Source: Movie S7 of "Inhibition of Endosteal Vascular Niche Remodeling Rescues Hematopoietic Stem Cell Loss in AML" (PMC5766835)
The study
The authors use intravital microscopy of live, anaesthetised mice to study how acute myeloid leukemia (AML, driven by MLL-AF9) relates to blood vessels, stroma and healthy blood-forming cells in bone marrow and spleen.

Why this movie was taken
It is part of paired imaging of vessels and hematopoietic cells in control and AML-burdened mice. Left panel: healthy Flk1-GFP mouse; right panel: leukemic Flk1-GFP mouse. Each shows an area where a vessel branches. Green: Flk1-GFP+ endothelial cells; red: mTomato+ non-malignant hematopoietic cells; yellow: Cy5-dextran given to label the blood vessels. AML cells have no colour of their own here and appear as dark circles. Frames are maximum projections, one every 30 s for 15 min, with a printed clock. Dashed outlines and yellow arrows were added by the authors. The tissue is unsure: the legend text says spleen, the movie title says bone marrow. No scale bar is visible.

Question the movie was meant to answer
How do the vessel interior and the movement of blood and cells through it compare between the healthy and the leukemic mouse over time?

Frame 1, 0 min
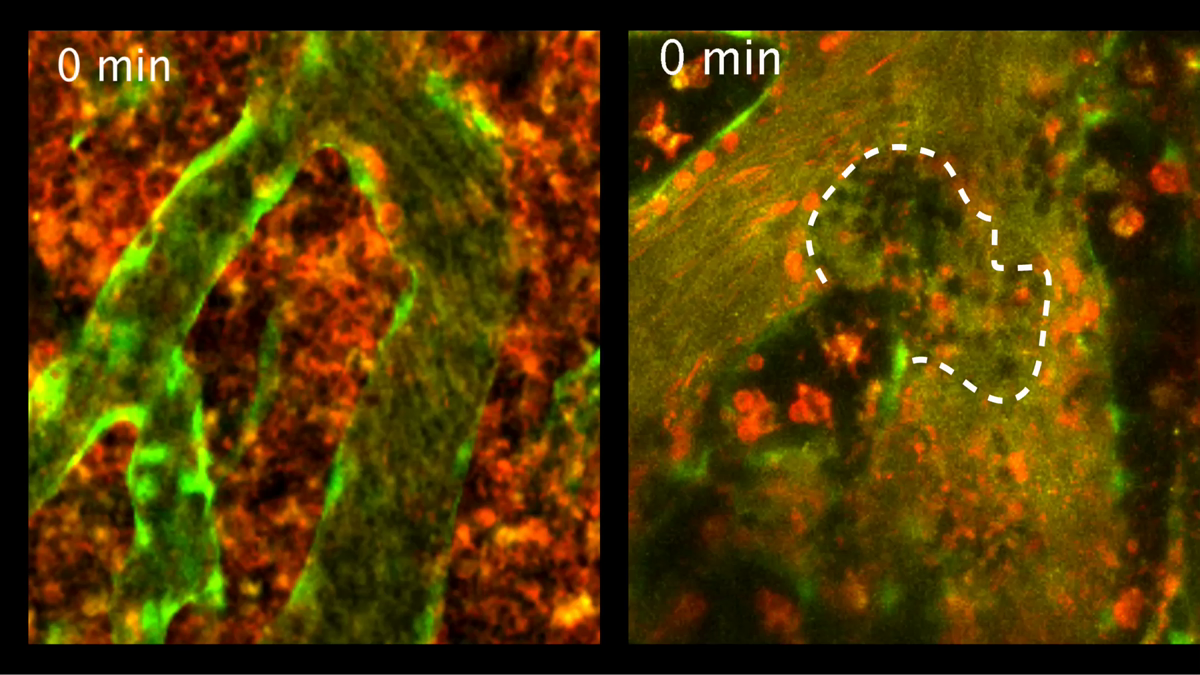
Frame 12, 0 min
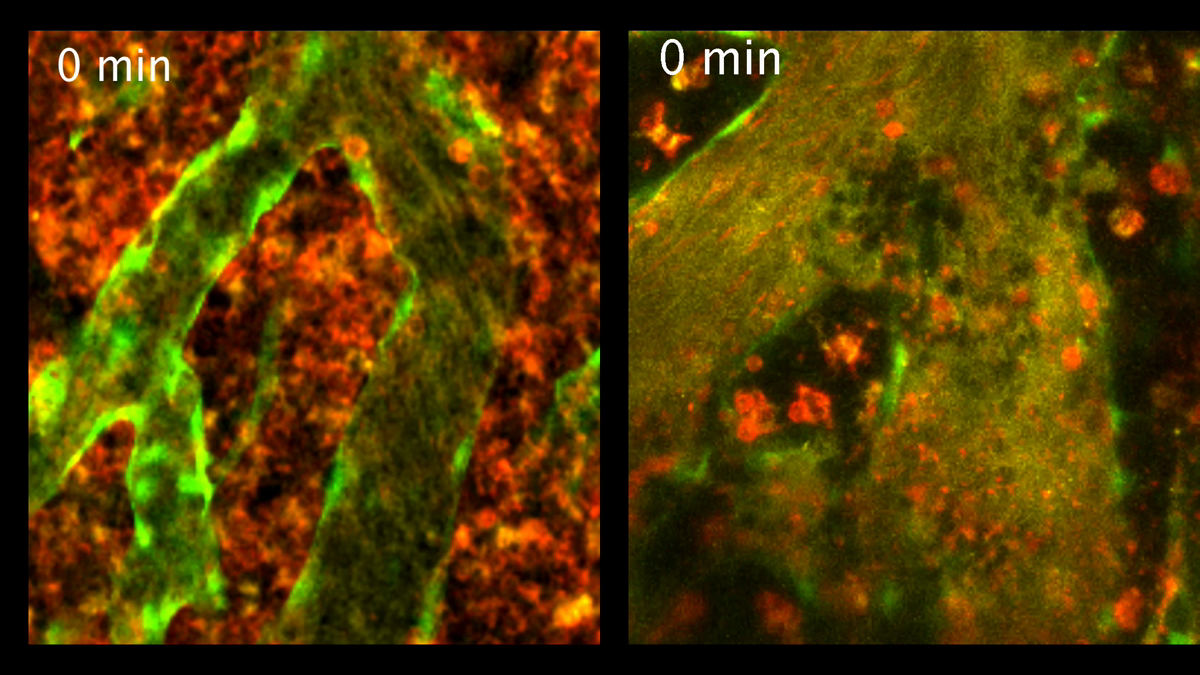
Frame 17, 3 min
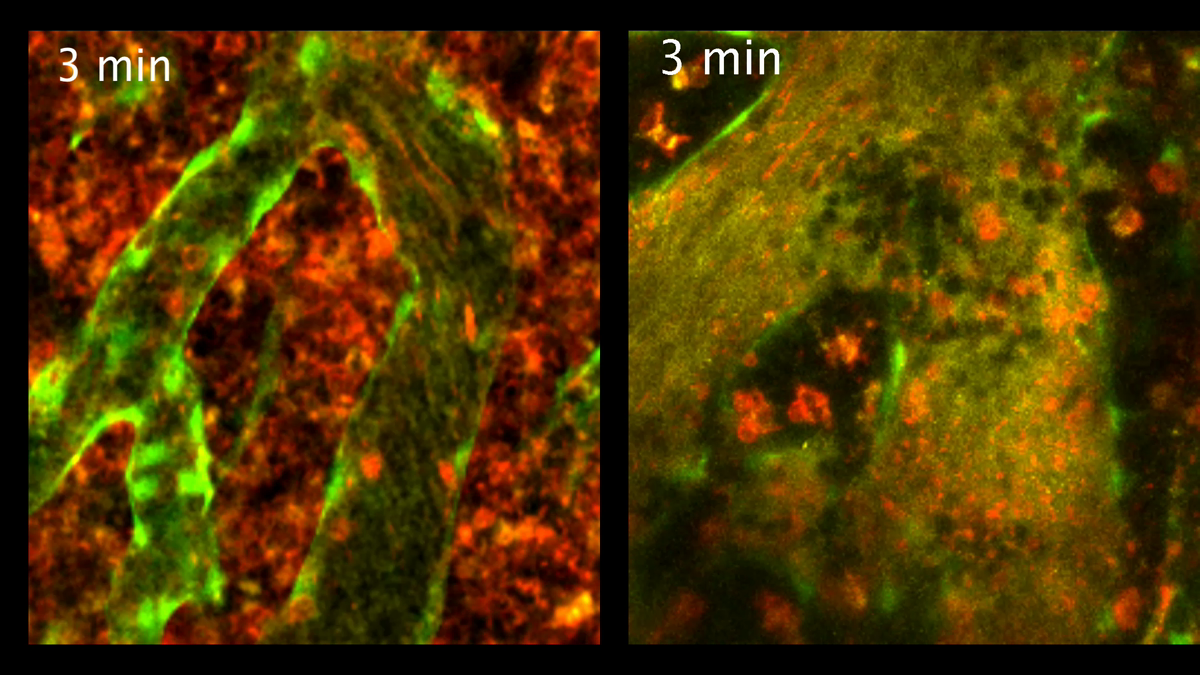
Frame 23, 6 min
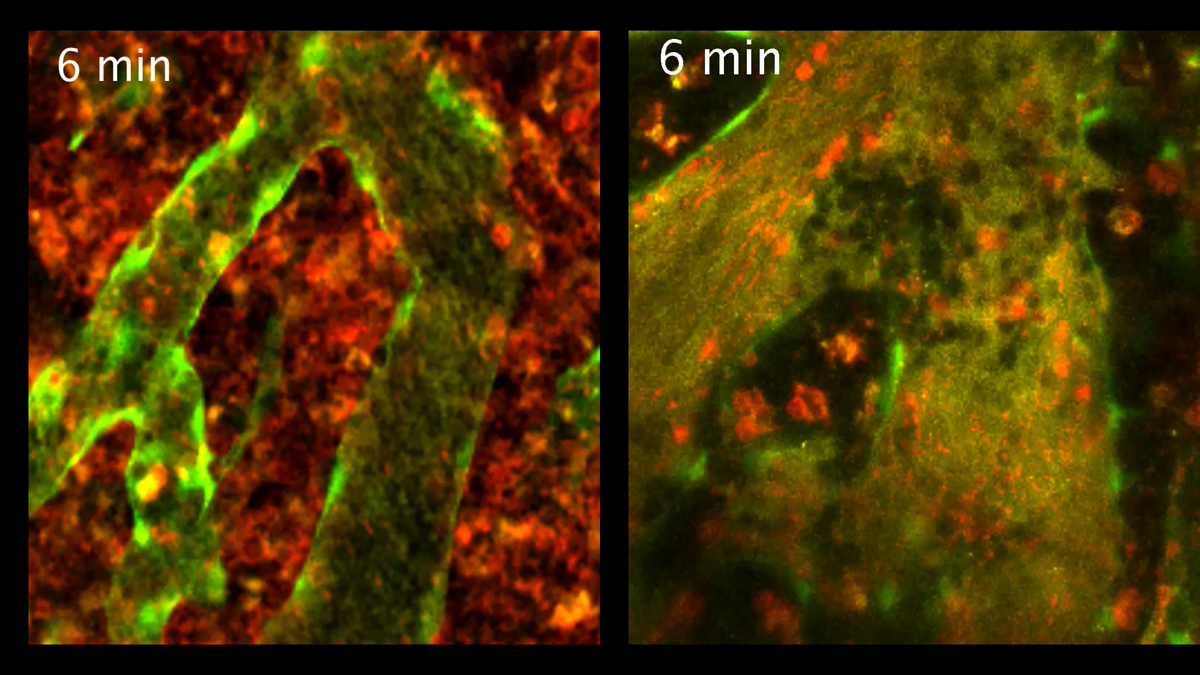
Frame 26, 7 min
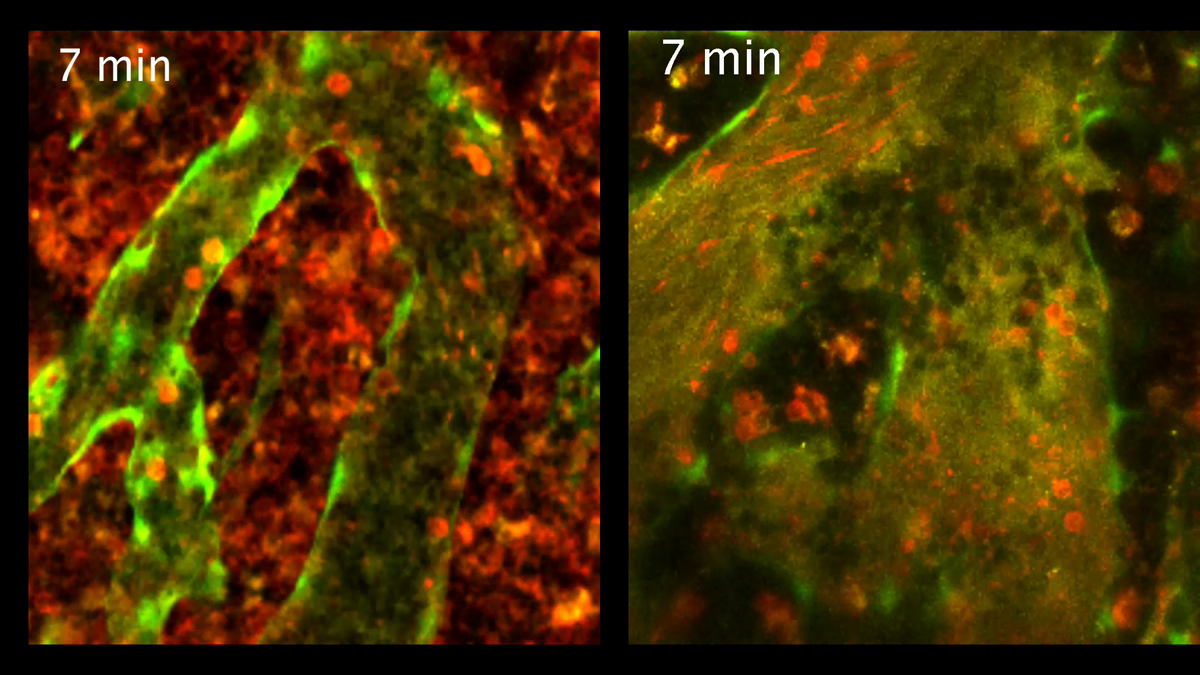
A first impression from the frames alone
A fixed, faint Flk1-GFP-like band runs through the aggregate and may be its anchor. A dim, greenish, dextran-poor vertical band lies inside the mass and seems to continue the line of the bright Flk1-GFP+ strip at the fork tip. A few small bright puncta lie between them. The band keeps its place all through the movie, including the 7 min rearrangement, when the dark cells around it change arrangement. The notes treat the mass only as cells held to the wall or to each other. Inference: an endothelial ridge, a transluminal strand or pillar (as in intussusceptive remodelling), or the crest of the dividing wall seen from above could enter the lumen and seed or anchor the mass. This would explain why the mass loosens and reforms at one place. A wall above or below the lumen, merged by projection, is the main alternative.

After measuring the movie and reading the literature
Faint fixed green patch inside leukemia cell clump
In one leukemic vessel, a small faint green patch stays in place inside the clump of leukemia cells at a fork, but it covers only part of the band first described, does not visibly join the bright vessel-wall strip below it, and this flattened movie cannot show whether it lies inside the vessel or holds the clump.

What cannot be tested comes first. The idea that an endothelial ridge enters the vessel and anchors the leukemia cells needs single z-planes, an endothelial stain and more forks. The movie is a colour-merged maximum projection of one vessel in one leukemic mouse. Depth, cell type and anchoring stay open.

What is seen is narrower than the first reader's band. A dark, dextran-poor column lies inside the clump in all nine time windows and is its darkest part. Its pattern outlasts that of the surrounding cells, with start-to-end correlation 0.61 below and 0.36 above, against 0.09 and 0.22 for the neighbouring cell masses and 0.82-0.87 for tissue. The rearrangement at 7 min is a local event, since tissue correlation stays at 0.98.

The green is not one fixed band. At equal red level, the lower stub is greener than other dark cells in 29 of 29 frames, and on average 2% of matched cell pixels reach its median. The upper half barely differs and fades to none. The stub was outlined after seeing the maps, and in a coarser test it sat only near the 95th percentile of other blocks. At mid-height the green moves sideways at 7 min, and the lower dark core moves too. The strip's extension meets the pillar edge about 40 pixels left of the stub, and the stub tilts the other way; only a loose overall alignment remains. The nearby puncta are yellow or orange.

The source adds a caveat: these AML cells carry a viral GFP and are called GFPlow. Packed leukemia cells should look faintly green where dextran is absent, which suffices for the upper half. For the stub, as green as thin wall in the same panel, my best guess is wall or fork-crest endothelium seen face on, with cells packed around it. Green bodies overlying the lumen appear in two of three other movies, a control included. Against this, wall alone would not remove dextran from a maximum projection. A single brighter leukemia cell is also possible. A true strand is less likely: Movie S6 has a sharp GFP+ bar across a marrow vessel, but this patch is blurred and about a tenth as green as the strip.

The authors report clusters adhering to endothelium and blocking flow, not this patch. Pillars that hold up blood cells are known in zebrafish. What is left as new is one faint patch in one vessel.

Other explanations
(1) Column of packed AML cells, about 35%; likeliest for the upper half. FOR: AML cells carry a viral MLL-AF9-GFP and are called GFPlow in the Figure S5 legend, so dim green is expected where cells exclude dextran; the upper band is about as green as other dark cells (31% of matched pixels reach it); mid-height green moves at 7 min; lower dark core moves; early frames show two dark blobs with a lighter gap. AGAINST: only 2% of matched cell pixels reach the stub's median; though the coarser test put the stub near the 95th percentile, and one brighter AML cell could explain it.
(2) True intraluminal ridge, strand or pillar, about 12%. FOR: green stub plus dextran exclusion; loose overall alignment with the strip; a GFP+ bar in Movie S6. AGAINST: that bar is sharp and near wall brightness (76-150 against walls 101-116), while this patch is blurred and about a tenth of the strip; no local continuity; green not fixed along its length.
(3) Lodged GFP+ debris, colour-mixing residue or another green cell, about 8%. The paper reports GFP+ debris sometimes adhering in AML vessels. The fixed dot at (312,200) would fit.
(4) Drift or splice artefact: not supported; frame-to-frame tissue correlation stays 0.96-0.99.

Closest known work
Nearest: PMC5766835 (source; opened): AML clusters adhering to endothelium and blocking flow, same movie. Left as new: only the faint fixed green stub within that cluster, in 1 vessel. PMC8175082 (opened): intraluminal endothelial pillars in ccm2-CRISPR zebrafish hold up red cells; cutting them shrank the vein. Same idea of a pillar retaining blood cells; differs in species, cells and in having 3D and ablation proof. PMC6533523 (opened): SDF-1/CXCR4 recruits marrow-derived mononuclear cells that help form and stabilise intussusceptive pillars; no leukemia aggregates in the passages read. PMC7603052 (opened): review of blast-endothelium adhesion and leukostasis; no structural anchor in the passages read. Search results only, not opened: PMC5598545, PMC10706262.

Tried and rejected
Local continuation of the strip into the band: not supported. One uniform, fixed GFP+ band: rejected; green clearly above other dark cells is confined to the lower stub and a dot, and the mid-height green moves. Splice or drift at 7 min: not supported. Dextran bleed-through alone for the stub: unlikely within this 8-bit, colour-merged file, though the coarser block test was only borderline. The stub box was drawn after seeing the maps, so its 29 of 29 is not an independent test; the 13-px block search over the whole mass is the partial safeguard. Frames are also not independent samples. Literature searches found no leukemia cluster on a transluminal pillar.

